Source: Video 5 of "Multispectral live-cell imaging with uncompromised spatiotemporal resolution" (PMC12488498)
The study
The authors build an eight-camera detection module and an iterative spectral unmixing algorithm (RLSU), and test them for filming several fluorophores at once in living cells.

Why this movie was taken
It is one of the spinning-disk confocal tests, combining fluorescent proteins with a live-cell dye. Human U2OS cells, imaged at 37 °C, carry the ColorfulCell plasmid (six fluorescent proteins) and were incubated with SPY555-actin. No perturbation is described. Eight camera views were taken simultaneously and unmixed into seven channels, shown as one colour merge: nucleus (blue, TagBFP), plasma membrane (grey, Cerulean), mitochondria (red, mAzamiGreen), Golgi (green, Citrine), ER (tan, mCherry), peroxisomes (pale cyan, iRFP670) and actin (magenta, SPY555-actin). Colours are display colours, not emission colours. Probably a single plane over time, though this is not stated for this movie. The printed clock runs from 0 to 1080 s over 25 frames, so about 45 s apart if evenly spaced. The scale bar length is not given for the movie.

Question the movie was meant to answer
Where does each of the seven signals appear in the cells, and how do the labelled structures change over time?

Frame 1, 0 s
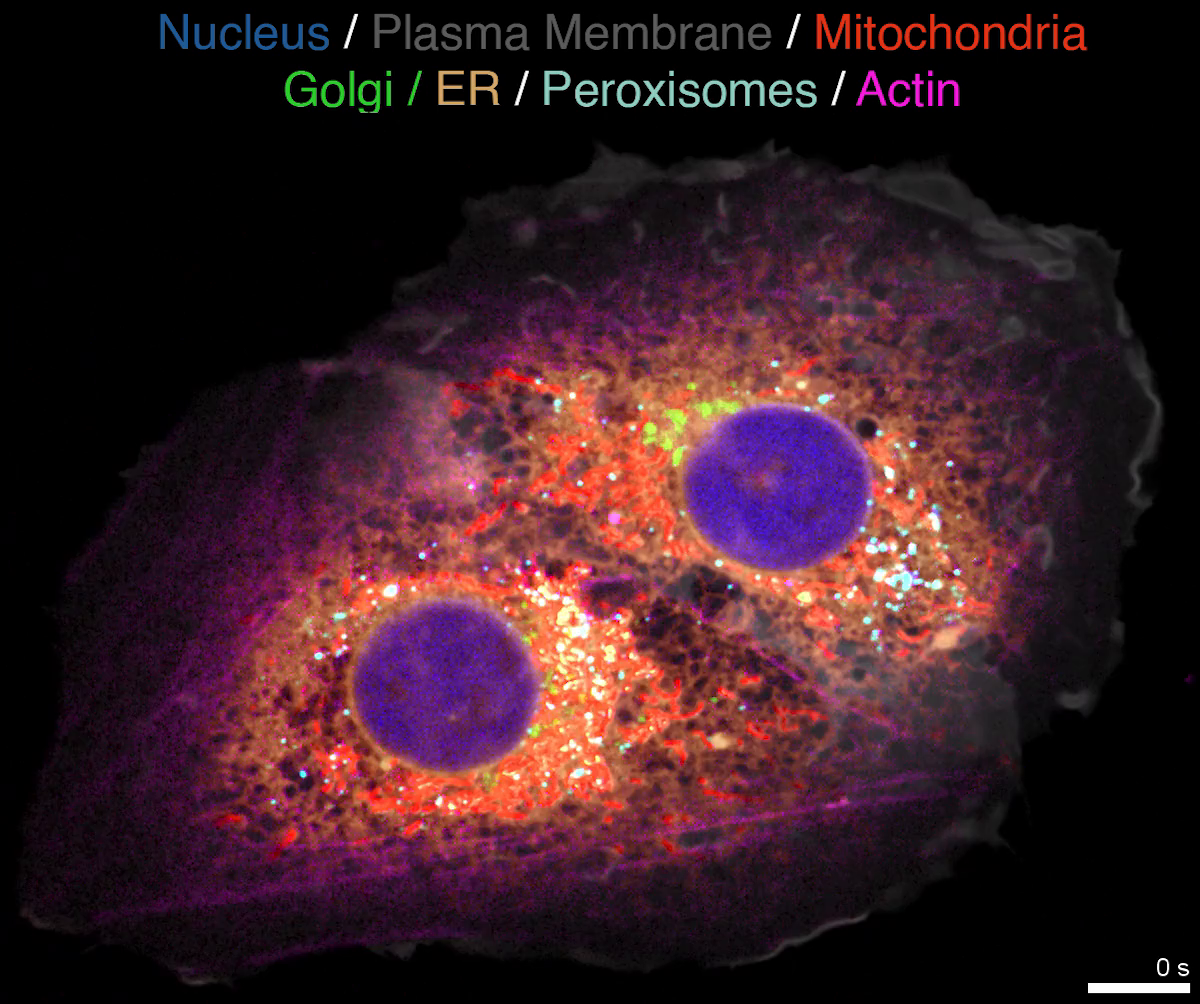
Two U2OS cells, probably overlapping neighbours because an actin-lined seam runs part of the way between the nuclei, are spread flat with their working organelles gathered centrally. In such cells, microtubules generally hold the Golgi near the centrosome and carry mitochondria and peroxisomes, while the ER spreads outward as a continuous network and actin shapes the cortex and edge. With no perturbation described, the movie follows ordinary organelle turnover and traffic over 18 minutes, and tests whether seven signals stay separable.

Both nuclei are smooth, intact interphase ovals, each rimmed by the ER marker where ER is continuous with the nuclear envelope. The ER meshwork thins toward the periphery and leaves many rounded gaps, perhaps vesicles or lipid droplets. Mitochondria are short, curved tubules crowded around the nuclei. The Golgi forms a compact juxtanuclear cluster in one cell but only small scattered pieces in the other. That second cell also packs bright puncta beside its nucleus that carry several markers; these could be lysosomes holding degraded fluorescent protein, peroxisomes overlapping mitochondria, or incomplete unmixing. Separate peroxisomes dot both cells. Actin stress fibres run along the cell margins, and plasma-membrane folds at the free edge suggest ruffling, which one frame cannot confirm.

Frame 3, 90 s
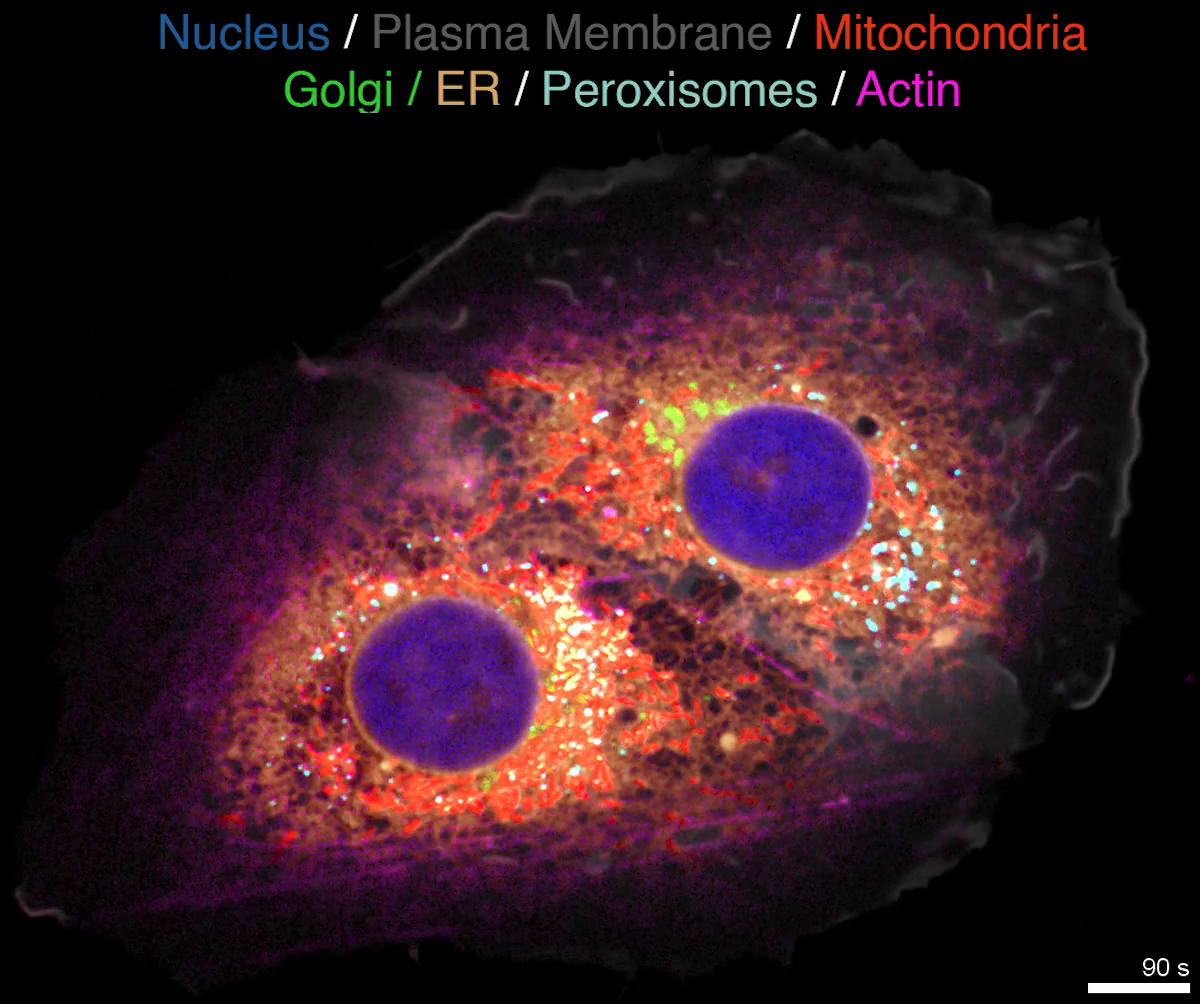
The plasma membrane is remodelling quickly while the organelle layout inside holds steady. Around the outer cell, the free margin replaces its ragged folds with a smoother rim on one side, advances slightly at the top, and draws back along the outer flank; the second cell's lower edge also pulls in a little. Curved membrane folds just inside the margin change shape and place within 90 s, which supports the ruffling guessed earlier. In other spreading cells, Arp2/3-driven actin polymerisation pushes such edges out while myosin and retrograde flow pull them back; the balance here is probably local, with no overall migration visible.

Both nuclei and the compact Golgi stay put, as does the largest ER-free gap beside the outer cell's nucleus. Peroxisomes and mitochondria shift only locally, as expected of tethered organelles making occasional microtubule runs. The multi-marker puncta persist as a cluster, so their identity is still open. The actin-dye signal drops by about a quarter across the second cell's periphery while its fibres keep their positions and organelle detail keeps its sharpness; this fits bleaching better than fibre disassembly or lost focus.

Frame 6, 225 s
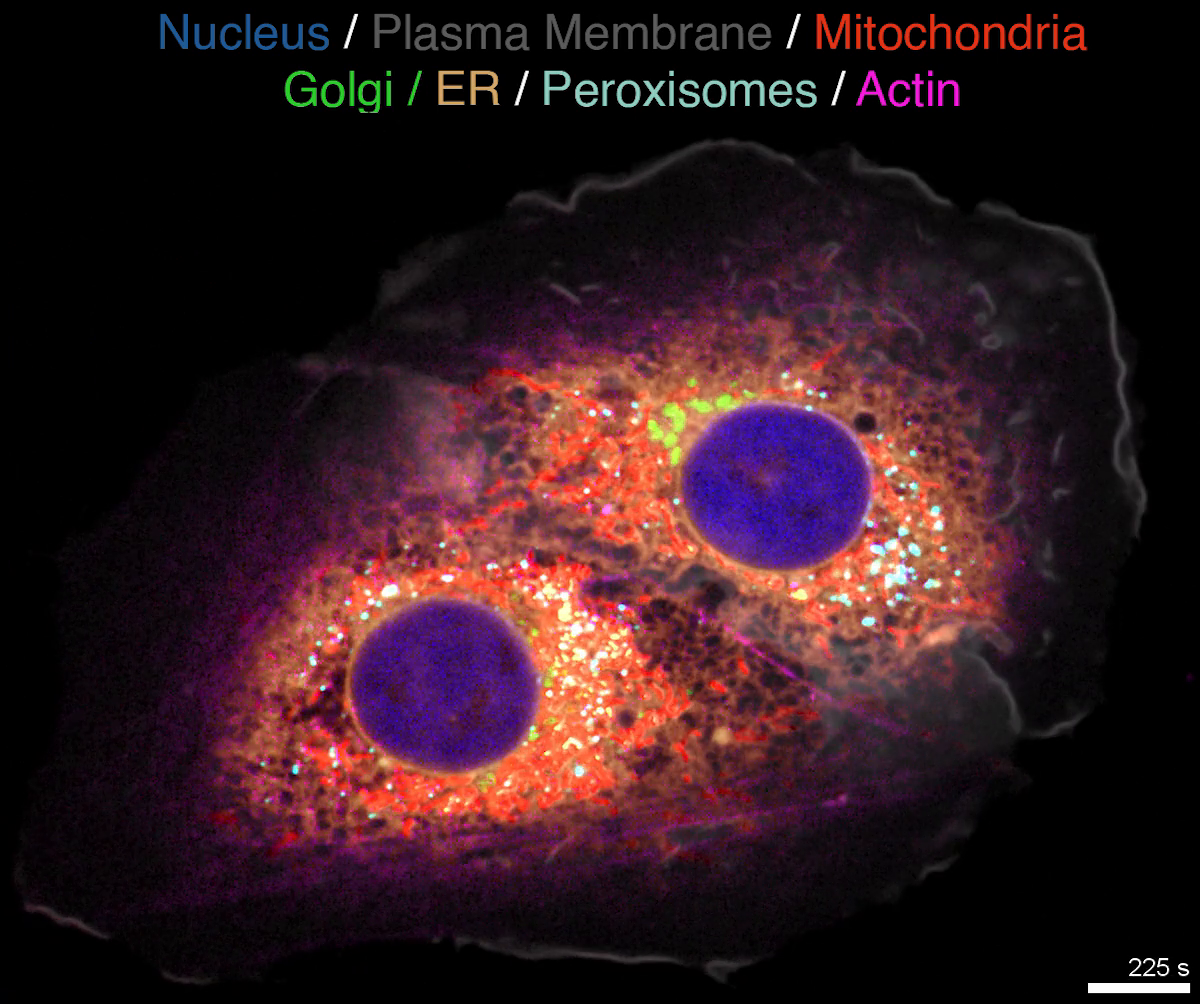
The outer cell is alternately extending and withdrawing its lamella rather than crawling. Between 90 and 225 s a thin sheet spreads beyond the formerly smooth upper-left margin, while part of the top edge draws back and the ragged far corner smooths out. Along the second cell's lower margin a continuous plasma-membrane rim replaces faint folds, and the rounded lobe near the outer cell's lower flank gains a sharp border. Such reversals fit locally shifting actin polymerisation, membrane tension and myosin pull. Some inner folds now look like small loops, possibly closing macropinocytic cups, though membrane seen edge-on could look the same.

Deeper inside, the second cell's loose mitochondrial tubules beside the foamy ER draw together into a dense, pointed wedge that reaches no farther than before, so this is local regrouping rather than an advance. Single mitochondrial rods lie ahead of it within the foam. The multi-marker puncta shuffle individually but stay clustered, so they are discrete mobile bodies whose identity remains unresolved. Nuclei and Golgi hold position. The actin bundle between the cells persists while the peripheral dye signal keeps fading smoothly, consistent with bleaching.

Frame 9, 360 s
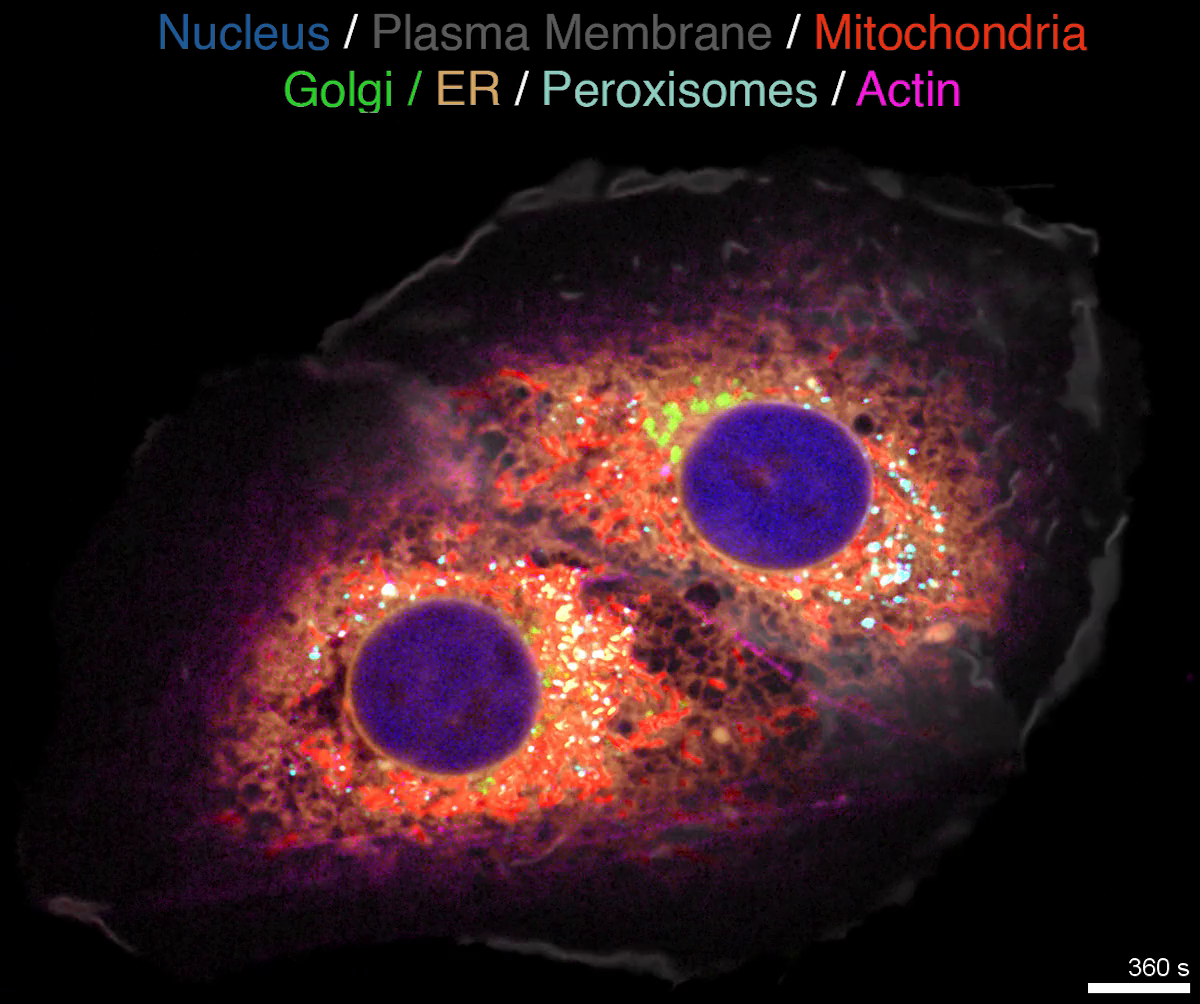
The outer cell's margin has moved into a folding phase: thin sheet lies beyond rims that were the edge itself. On the upper-left side, the sheet seen at 225 s has filled out and gained a straight, sharp border. Along the far flank, by contrast, the plasma-membrane signal thickens into bands set inward, with faint membrane outside them. Probably the older edge lifts and ruffles backward while fresh actin pushes out beneath it. The lower far corner withdraws its projecting lip by 315 s, and the nearby lobe loses its crisp outline.

Inside, the outer cell's long mitochondrial thread, reaching toward its neighbour at 270 s, is gone by 315 s, leaving shorter tubules nearer the nucleus; retraction, fission or leaving the focal plane would all fit. The second cell's mitochondrial wedge keeps its shape and reach. One actin-dye punctum stays nearly in place until 315 s, then apparently jumps to the Golgi's edge by 360 s, suggesting motor transport, perhaps of an endolysosome. Nuclei and Golgi still hold position.

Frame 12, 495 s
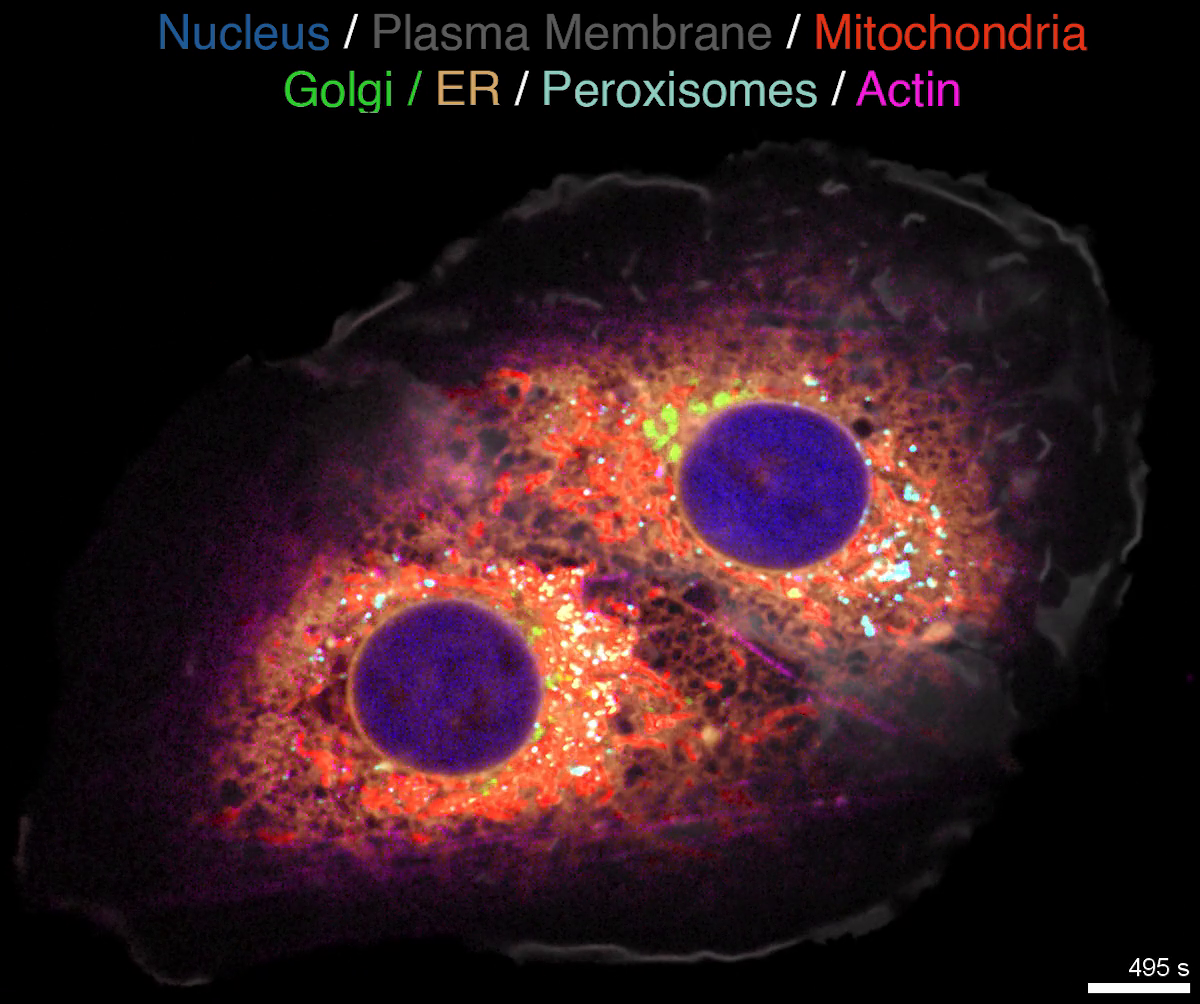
The outer cell converts its angular, folded far corner into a broad, rounded lamella, so this stretch of margin shifts from folding back to spreading. The corner and the inset plasma-membrane band below it are still present at 405 s; the band dims by 450 s and is nearly gone by 495 s, when a smoother arc bounds the corner, with thin sheet bulging past the top. Short, curved membrane pieces lie scattered behind the new edge, probably collapsing ruffles carried rearward, though closing macropinocytic cups remain possible. Nearer the seam, the lower flank does the opposite: its bright rim peels inward into a broad patch, leaving thin sheet outside it, so the cell reshapes itself without crawling. The second cell's lower-left fold fades while its continuous lower rim lengthens.

Inside, the actin-dye punctum stays at the Golgi's edge throughout, consistent with an organelle that was transported and then tethered. On the other side of that nucleus, the outer cell's peroxisomes gather: the largest touching group holds about a third of their bright area by 450 s, against under a quarter at 360–405 s. The second cell's mitochondrial wedge and multi-marker cluster persist.

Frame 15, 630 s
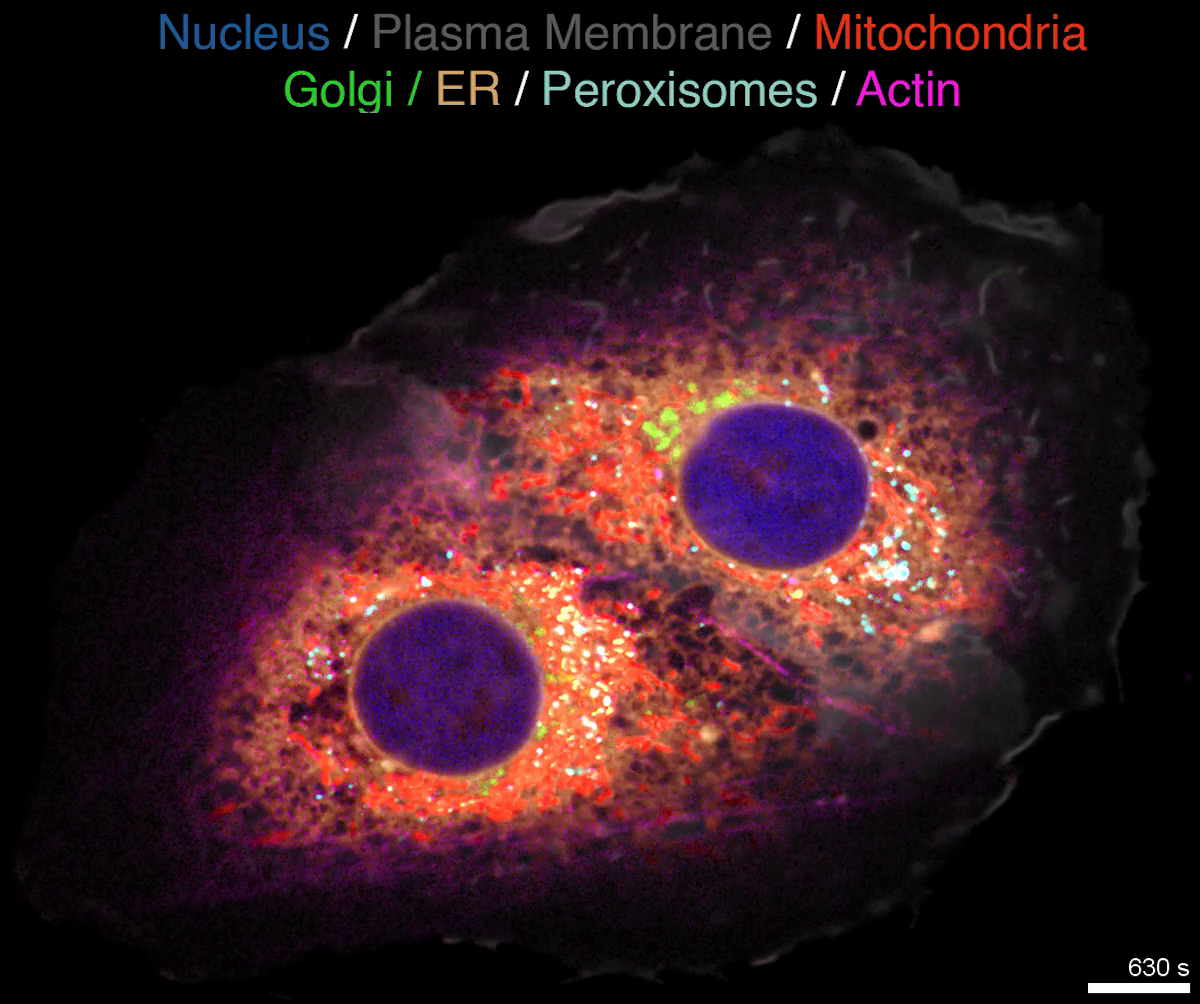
The outer cell ends its brief smooth spreading phase and returns to ruffling, so the rounded lamella of 495 s was one turn of the protrusion–folding cycle. Its upper-left rim buckles by 540 s and thickens into a band by 585 s, while thin sheet extends past the top. The upper-right arc likewise becomes folded, with membrane ahead of it. This repeats the pattern seen at 360 s, and fits weakly attached lamella lifting backward while actin renews protrusion. On the lower flank, the broad membrane patch disperses and a sharp fold forms nearby from 540 s. The second cell's margin turns over too: its continuous lower rim breaks into pieces. Neither cell crawls.

In the second cell, peroxisomes gather into a small ring on the side of the nucleus away from the seam, perhaps around a vesicle or lipid droplet, whose surface peroxisomes can contact. Near the seam, an ER-free gap changes from rounded to elongated, as ER tubules or the gap's contents rearrange. Nuclei, the compact Golgi and the multi-marker cluster hold position.

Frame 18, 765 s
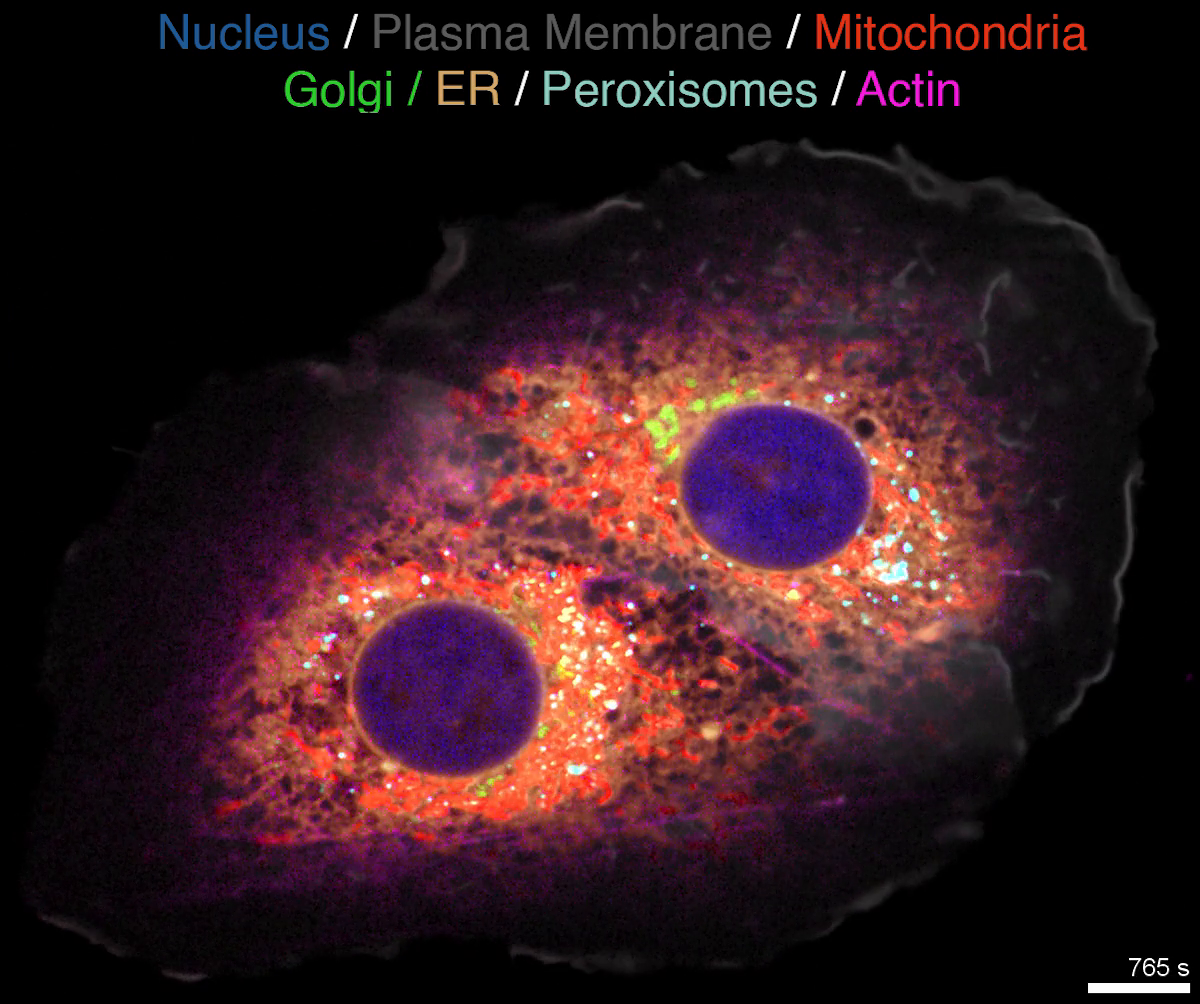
The outer cell swings back from ruffling to spreading along its far corner. By 675 s it has a nearly continuous plasma-membrane rim there, and by 765 s a broad, rounded arc. The switch is not uniform: along the top, the thick band sits slightly inside thin sheet by 765 s, while on the upper-left side the long straight border breaks by 720 s into a corner with a steep inward fold. Neighbouring edge segments therefore cycle out of phase, which fits local control of actin assembly and adhesion rather than one cell-wide signal. The lower-flank lobe regains its sharp border, and the second cell's lower-left corner regains a bright rim.

Inside that second cell, the peroxisome ring breaks up into a short row by 720 s, so the earlier vesicle-wrapping idea weakens; it may have been a chance grouping. ER strands partition the elongated seam-side gap into smaller spaces, and the mitochondrial wedge comes apart into separate patches by 720 s without losing much total area. In the outer cell, peroxisomes instead keep gathering: the largest touching group now holds about two-fifths of their bright area, from shared tethering, clustering on a track, or crowding in this plane. Nuclei and Golgi stay put.

